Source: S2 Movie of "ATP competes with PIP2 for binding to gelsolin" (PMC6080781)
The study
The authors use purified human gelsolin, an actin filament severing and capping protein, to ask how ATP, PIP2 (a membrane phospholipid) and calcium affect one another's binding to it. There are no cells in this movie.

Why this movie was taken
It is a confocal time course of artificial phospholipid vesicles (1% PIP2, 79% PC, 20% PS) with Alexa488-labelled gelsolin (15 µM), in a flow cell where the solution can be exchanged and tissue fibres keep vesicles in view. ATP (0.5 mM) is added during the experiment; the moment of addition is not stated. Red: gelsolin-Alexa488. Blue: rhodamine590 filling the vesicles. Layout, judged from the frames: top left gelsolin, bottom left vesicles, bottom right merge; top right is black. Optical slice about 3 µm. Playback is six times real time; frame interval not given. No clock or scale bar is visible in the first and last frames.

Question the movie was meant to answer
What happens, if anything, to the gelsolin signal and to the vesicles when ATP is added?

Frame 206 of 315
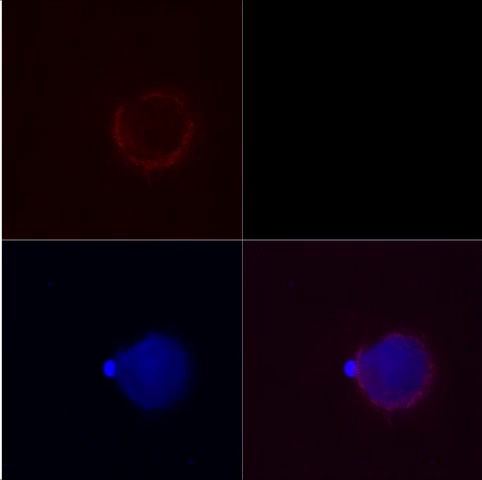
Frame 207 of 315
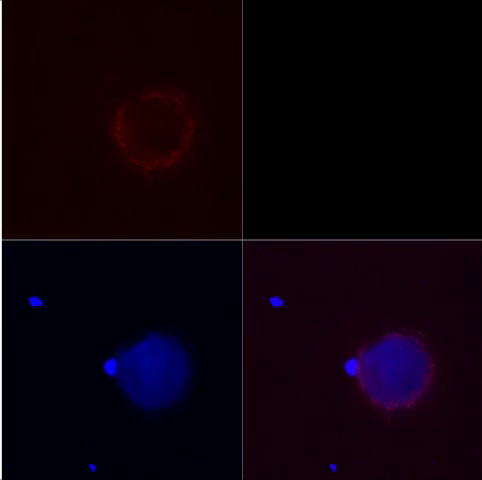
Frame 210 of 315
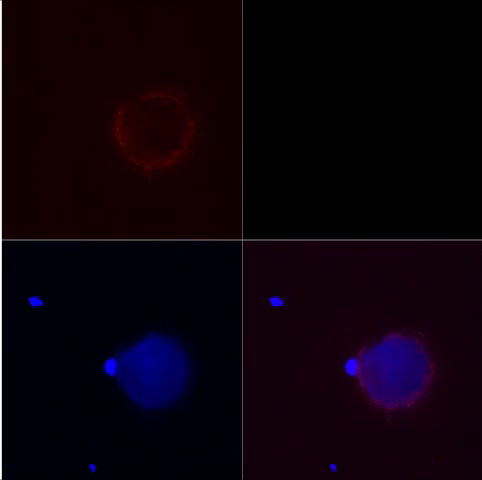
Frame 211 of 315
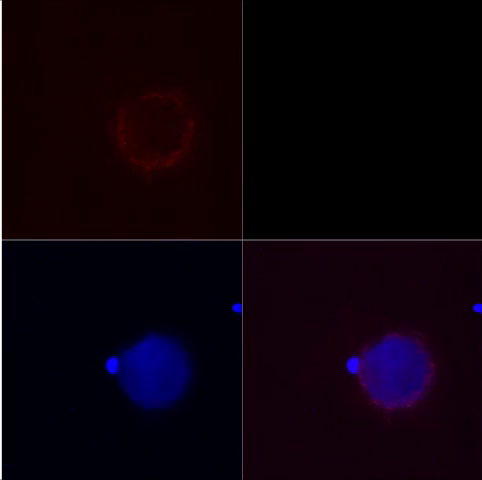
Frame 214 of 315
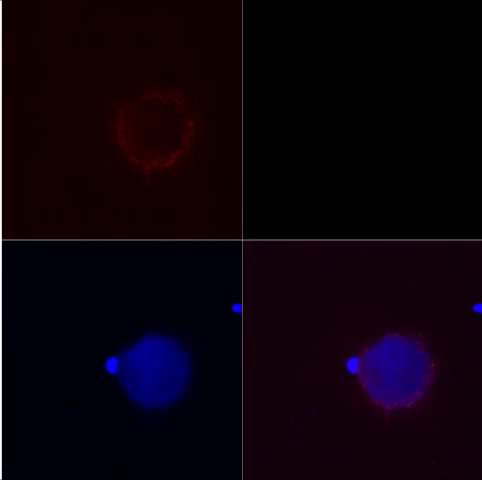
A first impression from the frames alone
The fastest gelsolin loss coincides with the main vesicle letting go of its tapered contact and rounding up. Seen: from about frame 72 to 206 the main vesicle is pear-shaped, with a taper running to the attached vesicle. By frame 211 a dark gap separates the two, and by 223-237 the main vesicle is almost a circle. The gelsolin rim falls most steeply over the same stretch (notes: about 40% of start at frame 204 to about 15% at 237). Inference: gelsolin with several phosphoinositide-binding regions might hold adjoining membranes together or stabilise a non-spherical shape, so losing it would release the taper. The reverse is also possible: release and tilt changed how the slice cuts the rim, lowering the signal without unbinding. The notes describe the rounding and the loss but do not treat them as one possibly coupled event.

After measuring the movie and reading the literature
Vesicle rounds as gelsolin leaves; no clear release
In one vesicle, the image turned from pear-shaped to round shortly before the last steep loss of gelsolin, and its small neighbour stayed beside it, so the movie neither shows the two coming apart nor that losing gelsolin caused the rounding.

This rests on one vesicle, and the tests that would show cause (z-stack, buffer-only exchange, no gelsolin, repeats) cannot be run on it. A large dye-filled vesicle coated with fluorescent gelsolin sits beside a small bright one. The claim is that the fastest gelsolin loss coincides with the large vesicle letting go of a tapered contact and rounding.

Rounding is seen: eccentricity falls from 0.45 to 0.15 between frames 184 and 211. Gelsolin loss is seen: the rim drops from 43 to 15 between frames 205 and 238, its fastest fractional fall, although an equally steep absolute fall occurs near frame 60.

Letting go is not established. A dark line does develop at the contact from about frame 207, deepening to half the body's brightness. The light left in it is what blur from two neighbouring bodies would give, so I cannot prove touching, nor a gap. But they do not move apart: centre distance stays at 42-46 pixels while the small vesicle shifts about 20 degrees round the large one. The paper's own after-image and S6 cartoon show them together.

Order is mixed. In 20 of 20 analysis windows of this single event, rounding reaches its midpoint before the final gelsolin loss, by roughly two to four scans. Yet, counted from the movie's start, the rim is already lastingly below half by frame 203, together with the rounding. Earlier loss could therefore contribute. Against gelsolin as glue, the small vesicle's far rim has almost none and the contact was not enriched early, though slightly enriched at frames 187-205. Against gelsolin as a shape-holder, the pear formed while gelsolin was falling, and the facet lies where it is scarce.

The optical section or three-dimensional shape also changed: blue brightness rose 1.7-fold with slightly less area, the small vesicle's cross-section nearly tripled, and the blurred edge sharpened. Since the legend places the outer layer on the coverslip, I infer that the vesicle relaxed, lifted or tilted while gelsolin was independently leaving (about 60%). Gelsolin also leaves two followed vesicles in S1, too small to show shape.

The paper already reports a shape change concurrent with gelsolin release and suggests deformation by gelsolin. Ezrin, a comparable protein, does zip membranes, with enrichment at the interface; adhesion and solution changes alone can flatten, free or move vesicles. What remains is a small refinement: the order in one vesicle, and no visible parting.

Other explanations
A. Gelsolin bridges the two vesicles and its loss releases the taper (about 5%). For: a dip develops at the contact from about f207, and blur cannot exclude a very narrow gap. Against: no movement apart; far rim of the small vesicle has almost no gelsolin (about 5 units); contact-line red 51-57 at f1-72 is below right and bottom rim (74-95), though at f187-205 the contact side is 1.1-1.3 times other sectors (mildly for).
B. Gelsolin coat stabilises the non-spherical outline, and loss past about half lets it round (about 25%; general form suggested by the authors). For: rim lastingly below half at f203 coincides with rounding. Against: the pear appeared while gelsolin was falling (f61-92), with a rounder vesicle at peak gelsolin; the facet lies where red is scarce (17-18 against 45-50); rounding leads the final loss.
C. Red fall is mostly a slice artefact (about 10%). For: the 69-50-67 dip shows the signal can swing by 25% and recover. Against: rim sum and peak fall together, blue rises, no recovery; S1 loses gelsolin too.
D. Bleaching: may add to slow loss; does not explain faster loss at f205 or the blue rise.
E. Flow or osmotic change: vesicles made in 200 mM NaCl, washed in 2 mM Tris. One possible driver of the best reading; untested.

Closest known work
PMC6080781 (opened; nearest): same movie; reports concurrent shape change and suggests gelsolin deforms vesicles. Left as new: only the order of events in one vesicle and the lack of visible separation. PMC6167055 (opened, passages): ezrin, another PIP2-binding actin-linked protein, zips membranes and is enriched at the interface; no comparable early enrichment here. PMC12550850 (opened, passages): deflated vesicles flatten by adhesion and may detach; no gelsolin. PMC13597639 (opened, passages): lowering adhesion by solution exchange in flow partly detaches vesicles, which start to move; no gelsolin or ATP. PMC9224789 (opened, passages): review of osmotic and chemical shape changes. Seven searches gave no title or opening on gelsolin tethering vesicles; this is limited to open papers.

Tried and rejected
My earlier argument that residual light between the bodies proves contact: withdrawn, blur alone predicts it. My earlier statement that the dip is equally deep in earlier frames: withdrawn; those minima at about 20 px lay inside the body, and the contact dip deepens from about f207-211. 'Side away from contact loses first, contact later': narrowed, since bottom and upper left lose later still. Gelsolin loss leading rounding: not found for the final loss, but simultaneous on a whole-movie baseline. Frames after about f298 discarded for shape (field jump, small vesicle not segmented), and eccentricity blips at f109-121 and f262 treated as segmentation errors. Checks failed and were replaced by a check.

